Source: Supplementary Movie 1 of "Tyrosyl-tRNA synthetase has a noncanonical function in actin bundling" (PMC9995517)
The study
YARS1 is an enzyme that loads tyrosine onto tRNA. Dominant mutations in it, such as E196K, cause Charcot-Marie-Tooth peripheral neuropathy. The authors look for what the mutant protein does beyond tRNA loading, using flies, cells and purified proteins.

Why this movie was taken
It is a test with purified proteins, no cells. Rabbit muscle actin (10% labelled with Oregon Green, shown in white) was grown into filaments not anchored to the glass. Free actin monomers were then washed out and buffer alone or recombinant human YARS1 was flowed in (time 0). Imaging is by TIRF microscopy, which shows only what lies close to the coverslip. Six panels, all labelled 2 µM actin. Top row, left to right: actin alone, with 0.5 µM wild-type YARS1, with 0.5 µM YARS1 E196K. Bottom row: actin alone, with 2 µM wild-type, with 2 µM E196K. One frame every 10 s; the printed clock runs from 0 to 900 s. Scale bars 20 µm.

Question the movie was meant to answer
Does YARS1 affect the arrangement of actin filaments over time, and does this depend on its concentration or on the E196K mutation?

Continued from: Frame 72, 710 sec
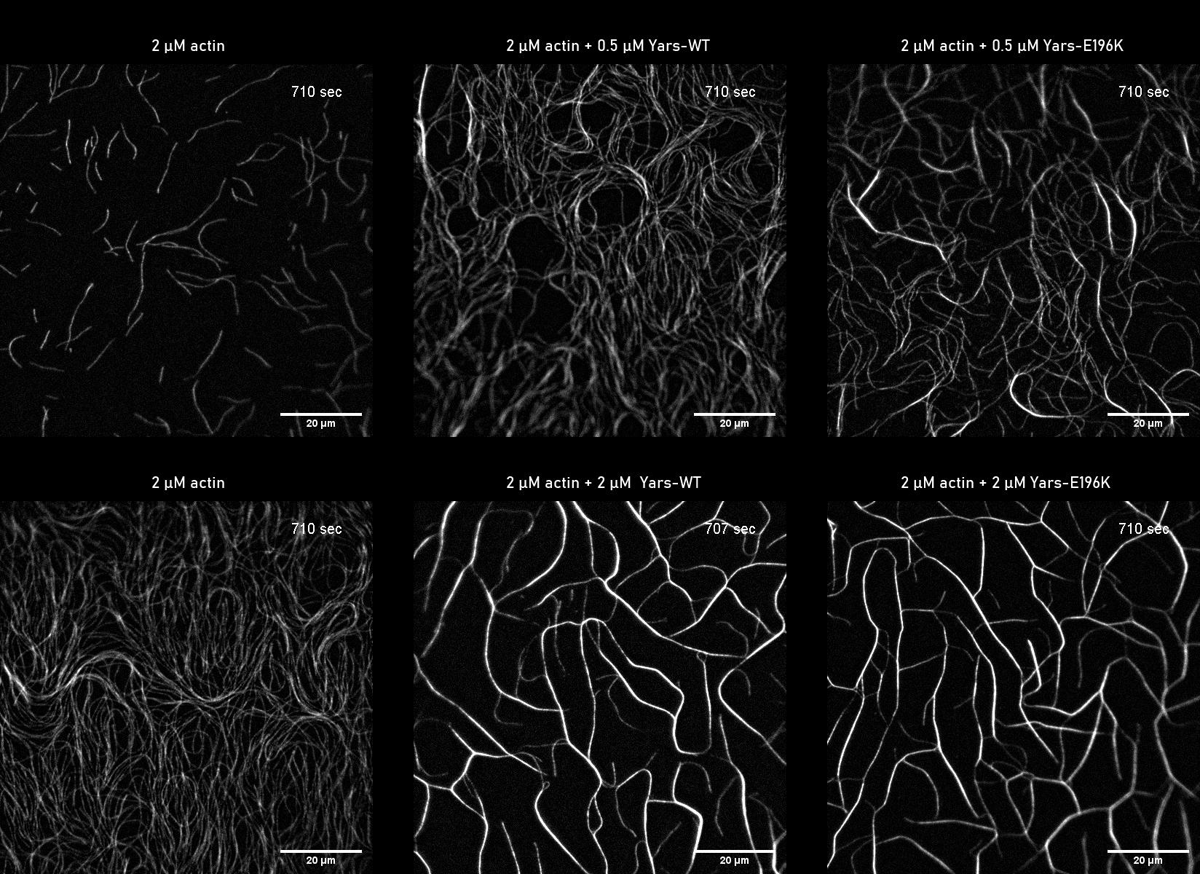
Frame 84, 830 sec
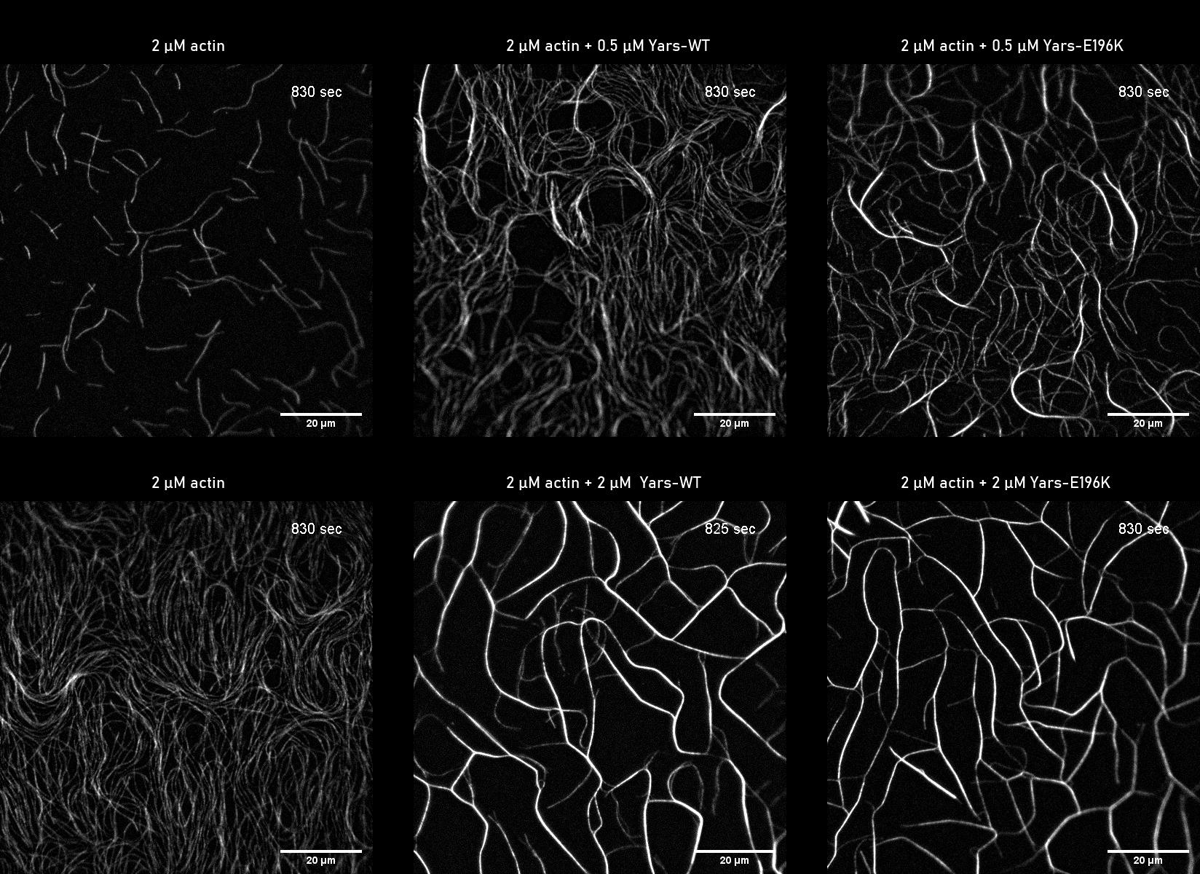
YARS1 at 2 µM keeps its network nearly fixed, and late growth now seems to come partly from ready-made bundles. With E196K, the bent strand seen at 710 s reaches a second branch by 720 s and then stays put as a bridge between the two, so a settling bundle can become a link. Thick pieces arrive at one edge from 720 s, joined by more at about 830 s, and a bright, straight strand appears near 770 s and stays among the older bundles. Another starts from a junction at 820 s and is about 9 µm long by 830 s. Such sudden arrivals were probably bundled in solution, out of TIRF range, then settled. Wild-type bundles hold their junctions, though a few fine splayed tufts remain.

At 0.5 µM, E196K bundles persist. The long strand that had frayed gathers again from about 740 s and is bright by 770 s, so its filaments probably zipped back together, and a neighbour frays for a while beside it; bundles here can still open and close. Wild-type gains a short, bright strand beside a gap at 800 s that is still there at 830 s, and a second strand nearby brightens, supporting weak bundling.

In crowded actin alone, the convergence point spreads to the brightness of its surroundings by 830 s and the wavy strands loosen further, while sparse filaments still meet without zipping.

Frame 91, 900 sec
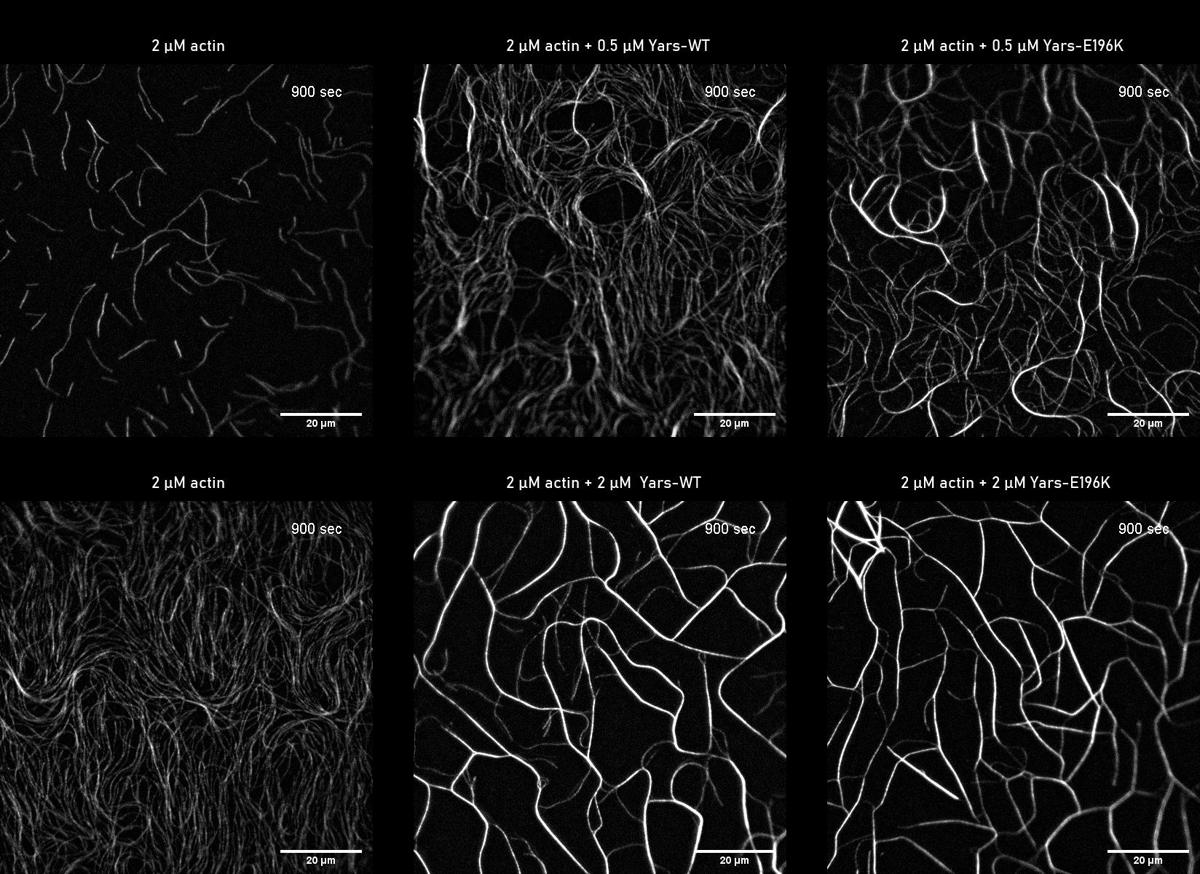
YARS1 at 2 µM ends with stable actin networks. Wild-type changes little, though the end of one long bundle lengthens and curls toward a neighbour in the last 20 s. The E196K network keeps its old junctions but still gains whole bundles: the pieces at its edge grow into a star of thick, straight strands by 890 s. The straight strand that began at a junction advances about 12 µm between 830 and 850 s, meets an older bundle and holds. Both changes are too fast for filament-by-filament zipping or growth, so these bundles probably formed in solution and are being laid onto the surface.

At 0.5 µM, E196K gains a bright, curved bundle that unrolls beside an older forked one between 840 and 880 s. With wild-type, the short strand that appeared beside a gap fades from about 870 s and spreads apart, so that attachment lasted only about a minute. Other wild-type strands stay bright, including those at the field's edge and one below the gap, so this dose does bundle weakly, with crosslinks that can let go.

Both actin-alone fields remain unbundled, the crowded one's wavy strands fading further. Bundling therefore depends on YARS1 and, within this movie, is far stronger at 2 µM. E196K retains it, but unequal starting densities leave open whether it bundles better.

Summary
Actin filaments normally stay apart because of their negative charge, unless something links them. At 0 s most are thin and separate, and many are probably bent by flow. At 2 µM, YARS1 gathers them into bundles. E196K filaments first accumulate, and two straight bundles stand out by 120 s. With wild-type, the filaments seen at 0 s leave view by 20 s, and new actin returns as dashes that merge into strands by 240 s. By 470 s both form branched networks, as expected if filaments caught at one point then zip along their neighbours. From about 590 to 710 s, most junctions barely move and few loose filaments remain. From about 700 s whole bundles are laid down with E196K, two of them lengthening at 0.5 to 0.6 µm per second, too fast for growth, so they probably settle from solution.

At 0.5 µM, E196K makes a few lasting bundles among single filaments. Wild-type filaments mostly interweave, but a few bright strands last for minutes while others open again. In actin alone, flow-made bright strands in the crowded field loosen, and sparse filaments meet without zipping. The crosslinker is presumably YARS1 itself, perhaps as its known dimer, but binding is not seen directly.

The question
Yes: YARS1 rearranges actin filaments into stable bundles and networks. The movie answers this clearly at 2 µM (compare 0, 470 and 900 s), because both actin-alone fields stay unbundled. The effect is stronger at 2 than 0.5 µM for both proteins, although two doses in single fields give no dose curve. Even at 0.5 µM the area that stays bright for 100 s grows with either protein, to about 1% of the field with E196K and 0.5% with wild-type, while in crowded actin alone it shrinks from 0.3% to almost none. E196K clearly retains bundling. Whether it changes its strength is answered only partly: at 0.5 µM its bundles are more distinct (710 and 900 s), but the wild-type field began denser, with more actin per YARS1 and more entanglement. At 2 µM the final networks have similar total length and brightness.

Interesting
First, the sparse 2 µM fields end with far more actin signal near the glass than at 0 s. Part of this is not special to YARS1: visible filament length in sparse actin alone also nearly doubles, from residual monomer, end-joining or settling. Its total signal hardly rises, however, partly through bleaching, whereas the 2 µM signal rises severalfold. Bundles settling or drawing filaments down seem the likeliest source of the excess, with moderate confidence; imaging beyond TIRF depth, with seeds and new actin in different colours, would separate these.

Second, networks stop as branched polygons instead of collapsing into a few thick bundles. Junctions may be trapped by tension, surface contact or slow crosslink turnover. The arrest is clear, its cause a guess. At 0.5 µM some strands open and close again, so crosslinks there can let go, and the arrest may need many of them. Washing out YARS1, severing single strands with a laser, or tracking labelled YARS1 exchange would test it.

Third, late E196K bundles at 2 µM are thicker and straighter than the curved surface ones, so assembly in solution may pack filaments differently. Confidence is low, since this is one field; electron microscopy, polarity marking and repeats with wild-type would help, and dimer-disrupting mutants would test the crosslinking model.

